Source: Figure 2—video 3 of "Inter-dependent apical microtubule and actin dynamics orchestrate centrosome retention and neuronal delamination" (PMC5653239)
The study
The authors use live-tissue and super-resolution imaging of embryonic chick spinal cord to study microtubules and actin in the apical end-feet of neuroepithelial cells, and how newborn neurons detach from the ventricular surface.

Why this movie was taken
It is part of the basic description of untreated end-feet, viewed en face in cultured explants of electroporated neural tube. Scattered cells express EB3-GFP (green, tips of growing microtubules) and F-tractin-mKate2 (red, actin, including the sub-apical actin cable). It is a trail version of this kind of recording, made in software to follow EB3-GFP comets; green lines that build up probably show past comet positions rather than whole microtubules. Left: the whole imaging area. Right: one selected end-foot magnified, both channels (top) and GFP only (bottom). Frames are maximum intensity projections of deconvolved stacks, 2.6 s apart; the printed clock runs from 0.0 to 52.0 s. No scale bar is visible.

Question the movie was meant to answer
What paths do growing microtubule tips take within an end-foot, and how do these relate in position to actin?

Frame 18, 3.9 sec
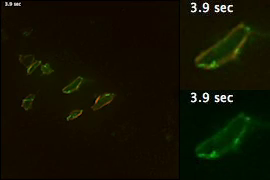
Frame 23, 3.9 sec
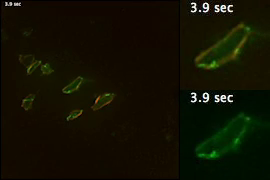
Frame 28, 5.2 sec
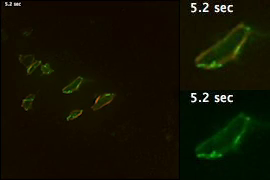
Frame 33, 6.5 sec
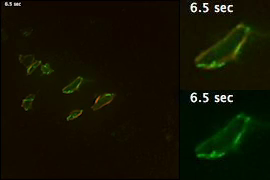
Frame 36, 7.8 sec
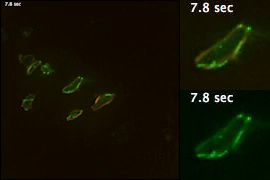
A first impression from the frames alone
Opposed tips use offset lanes along one margin, the backward one farther inside. Seen: tips advance toward the far narrow end close to the F-tractin line up to about 18 s. From 19.5 s a strand advances the other way by successive additions, roughly parallel to the rim but slightly inside, and passes the original spot. Established: EB3 marks plus ends, so opposite comet directions mean mixed microtubule polarity. Inference: the margin holds an antiparallel array that could support transport both ways around the end-foot, and polarity might be sorted by distance from the rim or by depth. The lane separation rests on one clear backward tip, so it may be chance.

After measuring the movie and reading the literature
Microtubules grow both ways along one cell edge
In one chick neural-tube cell, microtubule tips grow in opposite directions along the same edge; one backward tip cuts inside the actin rim, but five of six tracked backward tips stay on it, so this cell gives no support for sorting growth direction by distance from the edge.

The apical end-foot of a neuroepithelial cell is ringed by an actin cable, and the source shows that growing microtubule tips reach this ring and run along it. The question is whether tips growing opposite ways use separate lanes. The test this needs, direction against distance and depth in many cells, could not be run: depth is lost in the projections, and two other movies could be judged only from kymographs. What follows concerns one cell.

Its raw recording is Figure 2—video 2. Two tips, F1 and F2, advance toward the far narrow end near the F-tractin ridge (medians +0.04 and -0.17 µm). At clock 18.2 s a tip appears on the ridge at the bend and grows the other way for 16 consecutive images at 12.8 µm/min, similar to F1 and F2. In the stretch F2 had used it runs 0.25-0.44 µm inside the ridge, about 0.55 µm from F2's path. The reader's central description therefore holds for this pair. Speeds halve if the caption's 2.6 s interval, rather than the printed 1.3 s, is right.

As a rule, it fails here. Five of six automatically linked backward tracks lie within 0.06 µm of the ridge, and one manually tracked backward tip overlaps F2's lane. Three forward tracks lie well inside, though in the opposite half. Neither of two independent movies repeats the lanes: Figure 2—video 4 shows opposed tips on adjacent parts of one rim, and Figure 4—video 1 same-direction streaks at both distances.

Some measurements cut the other way. The rim-hugging backward tips all lie near the narrow end and are slower (4-6 µm/min); where the gap was measured there is one tip of each direction, separated in time. Local sorting is thus unsupported rather than excluded.

A simpler account covers much of the offset: the backward path is nearly straight (0.05 µm rms), while the rim bows up to 0.49 µm. It does not cover all of it, since the tip bends 0.17 µm off its chord and ends still inside. Why it grew straight, and whether it lies deeper, is untested.

Opposed growth along one stretch is seen. Mixed polarity is inferred from EB3 marking plus ends; coexistence as an antiparallel array, and any transport role, are not shown. Opposed growth is expected if spokes of a centrosomal wheel turn either way at the margin. Figure 2C already marks two comets turning opposite ways, and Figure 2B marks F1 and F2 in this cell, without scoring direction in the passages read. Fly epidermal tips also follow the border at shallow angles. What remains new is small: one backward tip over a stretch used earlier by a forward one.

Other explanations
1. Polarity sorted by distance from the rim: for, the 0.55 µm gap, with one forward and one backward tip in S 52-90 px and no clear counterexample inside it. Against, 5 of 6 backward tracks on the rim and B3 overlapping F2 nearby, and no repeat in 2 movies. About 10%.
2. Depth: B4 runs at another z and projects inward on a tilted end-foot. The needed test is z-stacks, which the maximum projections do not give. About 20%; it can act together with the chord account.
3. Unrelated tips surfacing in sequence: against, 16 consecutive images at constant speed, R2 0.988. About 2%.
4. Drift or channel shift: drift was corrected and the gap is between two tracks in one channel; time-dependent residual drift is not excluded but would need about 10 px, against about 3 px measured in total. About 1%.
5. Outward tips (F2's tail, F3, the -0.42 µm track) may lie in lateral protrusions or a neighbour; if F2 itself is partly outside the cell rim, the F2-B4 gap is overstated, though B4 is still inside the ridge. Untested.

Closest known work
Nearest, PMC5653239 (opened in passages): the source; same cell, forward comets, closeness to actin, and opposite turns in Fig 2C. Left as new: only a tip going backward over the same stretch in this cell.
PMC5093320 (opened): Drosophila epidermis; EB1 tips zip along the border at shallow angles (<30°) or undergo catastrophe at steep ones. Same geometry-driven idea; different tissue; passages read do not test rim lanes by direction.
PMC8995095 (opened): chick neuroepithelial lateral protrusions, comets mostly base to tip; bears on the outward tips at the bend.
PMC4151085 (opened): apical EB1 orientation in fly wing; passages read do not address distance from the rim.
Bellett 2009 (plus ends toward junctions): not opened, known here only through the source's citation.

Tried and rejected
Differences of the trail movie showed the same B4 path but were replaced by raw comets. Drift and panel misregistration cannot explain the gap. Rim and inner kymographs at first suggested two lanes, but the rim window also holds backward streaks. Detections in Fig 2—video 4 and Fig 4—video 1 were too crowded to link, so no per-track statistics exist there. The decisive test, direction against distance in many cells with z, could not be run. Searches found no direct match in titles and abstracts, which does not show absence.

